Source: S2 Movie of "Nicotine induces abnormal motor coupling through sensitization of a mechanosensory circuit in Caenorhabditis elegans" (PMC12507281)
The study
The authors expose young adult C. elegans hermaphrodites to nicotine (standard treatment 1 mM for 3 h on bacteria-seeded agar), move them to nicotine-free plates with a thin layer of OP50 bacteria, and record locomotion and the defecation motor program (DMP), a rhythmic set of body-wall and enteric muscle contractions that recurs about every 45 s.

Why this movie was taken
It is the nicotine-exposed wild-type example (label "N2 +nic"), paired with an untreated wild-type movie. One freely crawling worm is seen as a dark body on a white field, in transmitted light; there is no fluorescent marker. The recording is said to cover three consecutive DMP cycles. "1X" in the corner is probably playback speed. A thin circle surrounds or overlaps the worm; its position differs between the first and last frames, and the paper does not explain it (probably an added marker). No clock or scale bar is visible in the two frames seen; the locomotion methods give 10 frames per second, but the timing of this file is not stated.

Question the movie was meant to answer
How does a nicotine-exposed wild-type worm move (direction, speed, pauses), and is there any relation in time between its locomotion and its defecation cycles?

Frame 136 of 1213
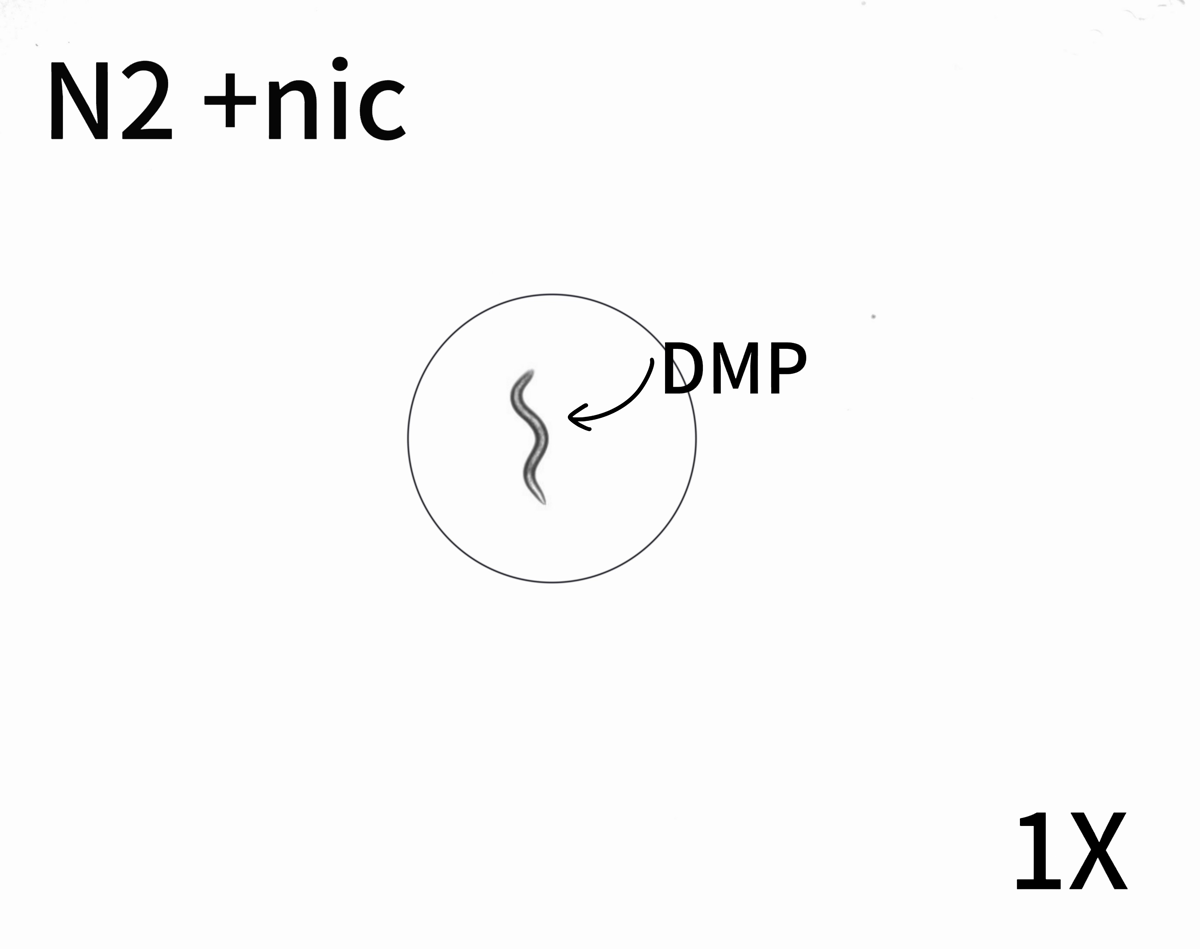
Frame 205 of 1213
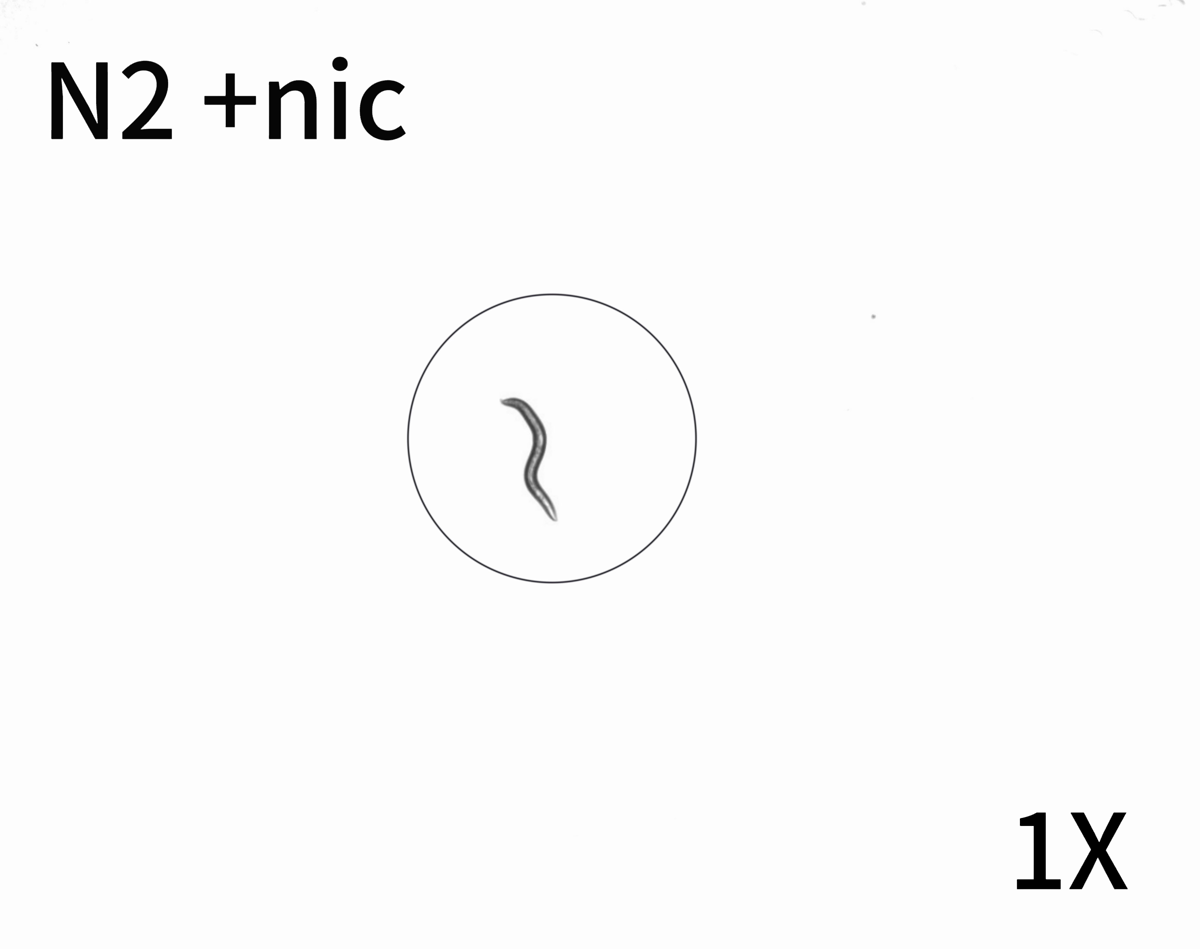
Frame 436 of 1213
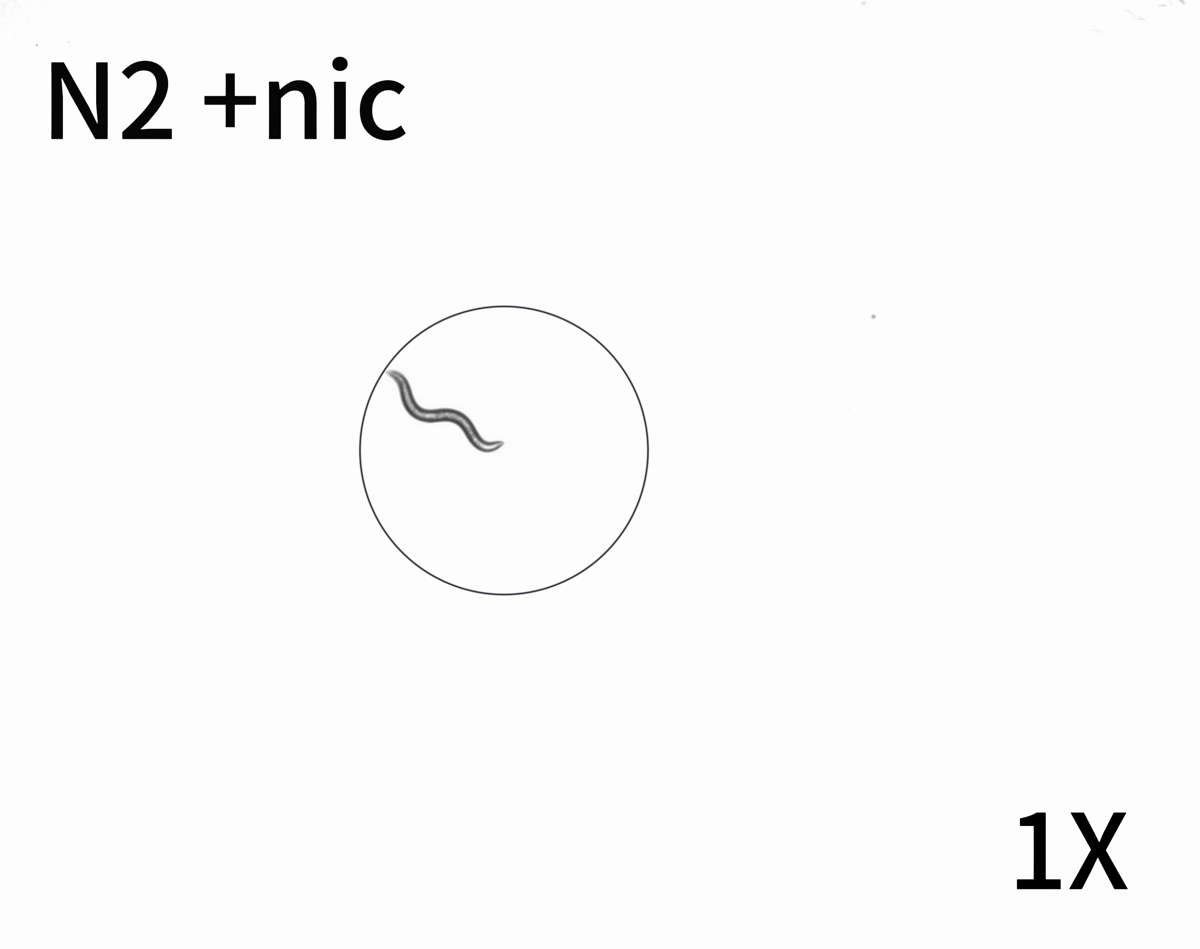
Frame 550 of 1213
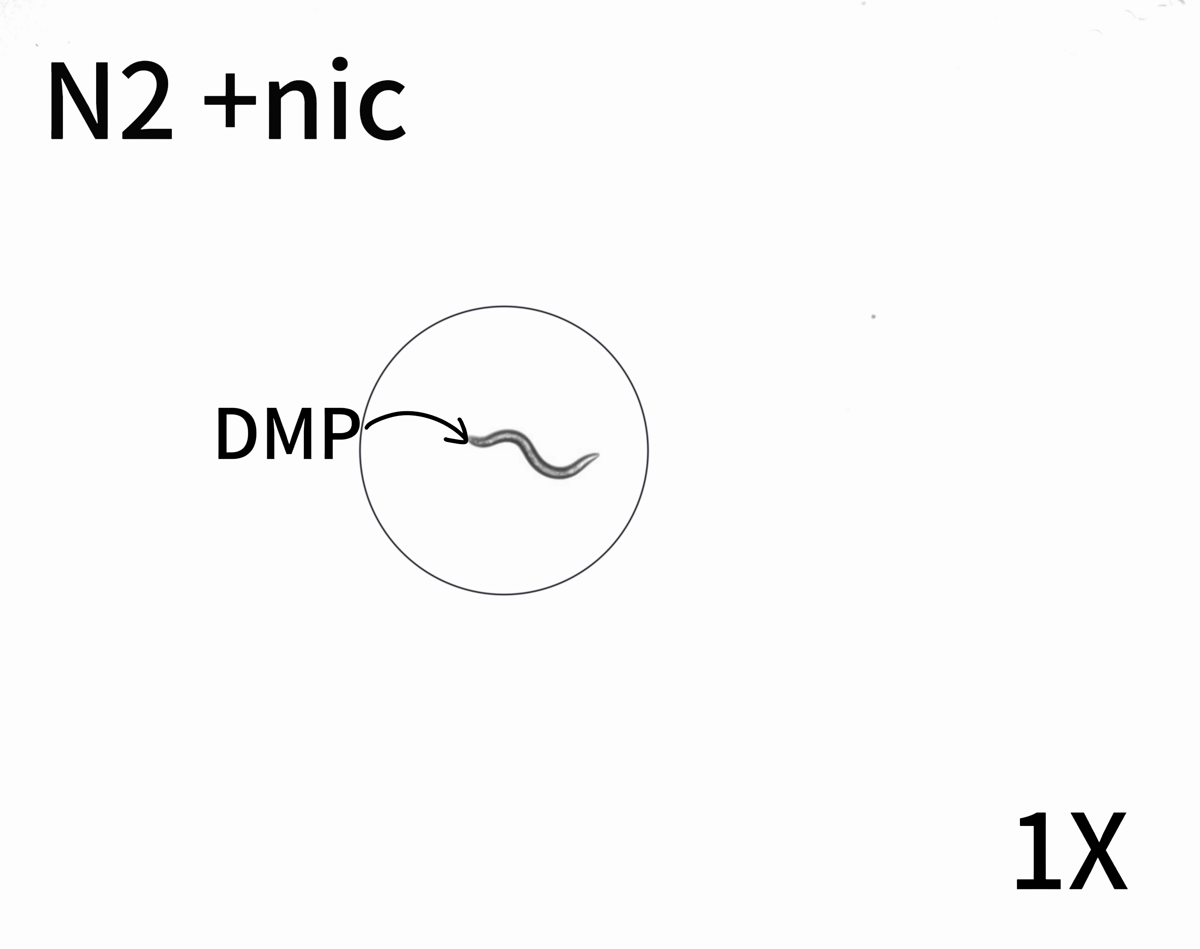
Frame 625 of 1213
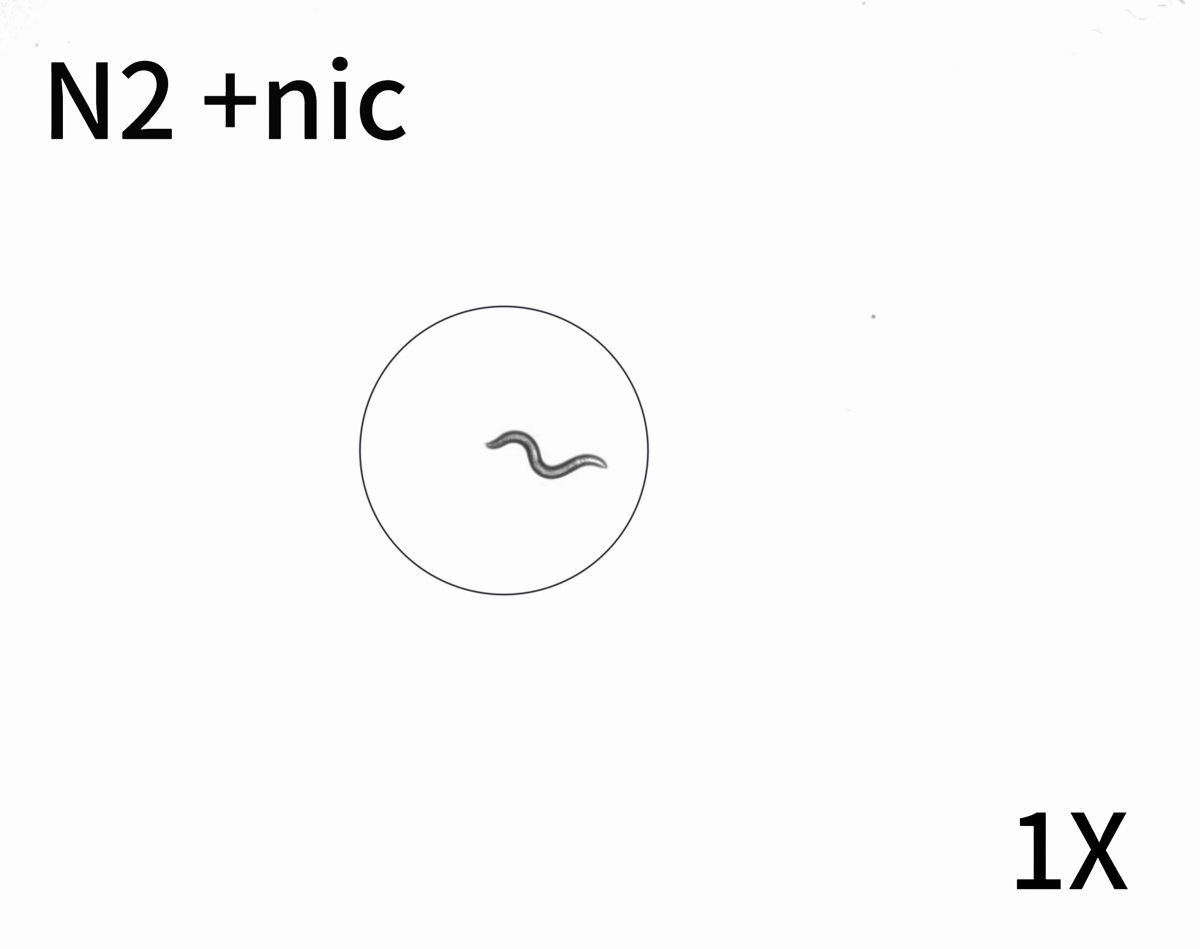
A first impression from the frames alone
Every defecation cycle is followed by a reversal lasting many seconds in the nicotine-exposed worm. Seen: after all three marks (136, 550, 955) steady head-first crawling slows to a stop as the body shortens. Backing then begins near frames 187, 600 and 1050 and lasts roughly 26, 18 and 15 s, counting the tenfold stretches and assuming 30 frames per second. Known: untreated worms usually show only brief backing between the posterior and anterior contractions, in a fraction of cycles. In the paired untreated movie, as noted earlier, the worm slows around its DMPs but resumes forward travel. Inference: prior nicotine turns a brief, cycle-linked pause into a sustained backward state, by strengthening or prolonging the response of the backward command circuit to a gut-timed signal. One worm per condition leaves individual variation open.

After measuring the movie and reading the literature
Nicotine worms back up after every defecation
After nicotine exposure, the one filmed worm stopped and crawled backward for about 16 to 25 seconds after each of three defecation contractions, whereas one untreated worm and two receptor-mutant worms mostly slowed and went on forward; this is the main published result of the source paper.

A worm that has been on nicotine and then moved to a clean plate crawls forward, makes a defecation contraction, stops, and backs up for a long time. In this movie that follows 3 of 3 marked contractions, in one worm.

The movie alternates 10X stretches of the whole field with 1X stretches in which a fixed circle magnifies the worm about twofold. Along the body axis, speed falls from about +0.2 to between -0.1 and -0.2 body lengths per second. Sustained backing starts at frames 187, 604 and 1051, about two to three seconds after each label appears, and close-ups show the body following its tail. Backing ends near frames 391, 775 and 1177, in sharp bends and fresh forward travel. The spans are 24.9, 20.2 and 16.0 seconds, if the file plays at 30 frames per second. They contain gaps: unbroken runs are at most 19.0, 8.0 and 7.0 seconds. None of the backing falls outside these windows.

One untreated wild-type worm and two acr-16 mutants, one of them given nicotine, mostly slow or dip briefly: 0 of 9 cycles show sustained backing, though some seconds were lost at the lens edge and one acr-16 worm backed for two seconds later in its cycle. An early trace showed false backing there, from mistaking tail for head; shape continuity and eye checks removed it.

The reader inferred that nicotine turns a weak, cycle-linked pause into a sustained reversal through the backward command circuit. The movie cannot test cause. The paper does, and this is its headline: nearly all cycles coupled against about 20%, with this movie as the example; longer reversals; need for the ACR-16 receptor in AVA/AVE command neurons; AVA calcium responses at each contraction; and need for touch receptor neurons. Weak posterior contraction in egl-8 reduces the effect, so the authors favour felt body contraction as the trigger. Brief backing between contractions in untreated worms was known in 2015 (PMC4657007).

What is left is small. The longest span exceeds the longest plotted, about 19.5 seconds, which suggests a strong example or different scoring. Marks are 57 to 75 seconds apart in the comparison movies, against about 45 plotted; unresolved. The closing turns are not described in the text, but turns commonly follow long reversals. The observation is real, the interpretation is right, and both are already published in the source paper.

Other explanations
1. Splice, lens or speed-up artefact: under 3%. Onsets lie inside unbroken 1X sections; the same editing gives 0 of 9 elsewhere.

2. Head/tail mix-up: under 2% here. It did give false backing in comparison movies, removed by shape continuity across cuts and checked by eye. In this movie backing is plain by eye.

3. Frequent reversals coinciding by chance with DMPs: under 3%. No backing outside the 35-s windows (0.0 of 36.8 s); 100 aligned events in Fig 1E. Only three cycles here.

4. Ordinary brief DMP-linked backing in one active worm: about 3%. Untreated mean is 1.0 s in S1D, though about 2.7 s in S3B read by eye.

5. A strong example was chosen: likely for length. The 24.9 s span exceeds the longest points in S1D (about 19.5 s) and S3B (about 18.5 s); counting unbroken runs (19.0 s at most) it does not. This does not change the direction of the result.

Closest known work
PMC12507281 (source; opened): same finding, same movie, larger samples, mechanism.
PMC4657007 (Sci Rep 2015; passages opened): untreated worms, mostly L4 larvae; backing peaks between posterior and anterior contractions, with forward motion after expulsion. Same coupling of defecation and direction; differs in having no nicotine and brief reversals. Nothing in the reader's claim is left as new.

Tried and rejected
Brightness-only head assignment gave false backing in comparison movies; replaced there by shape continuity across cuts, checked by eye. Continuity failed in the main movie because the coil near frames 397-412 swaps ends, so the brightness-based trace, with signs set forward by hand at frames 400-433, was used; this correction follows what is seen in a check. Body-length minimum of cycle 3 is a coil artefact. Label-off frame 1285 in N2 -nic is a pixel-count artefact. Early tracking runs failed on memory and on clipped lens circles.

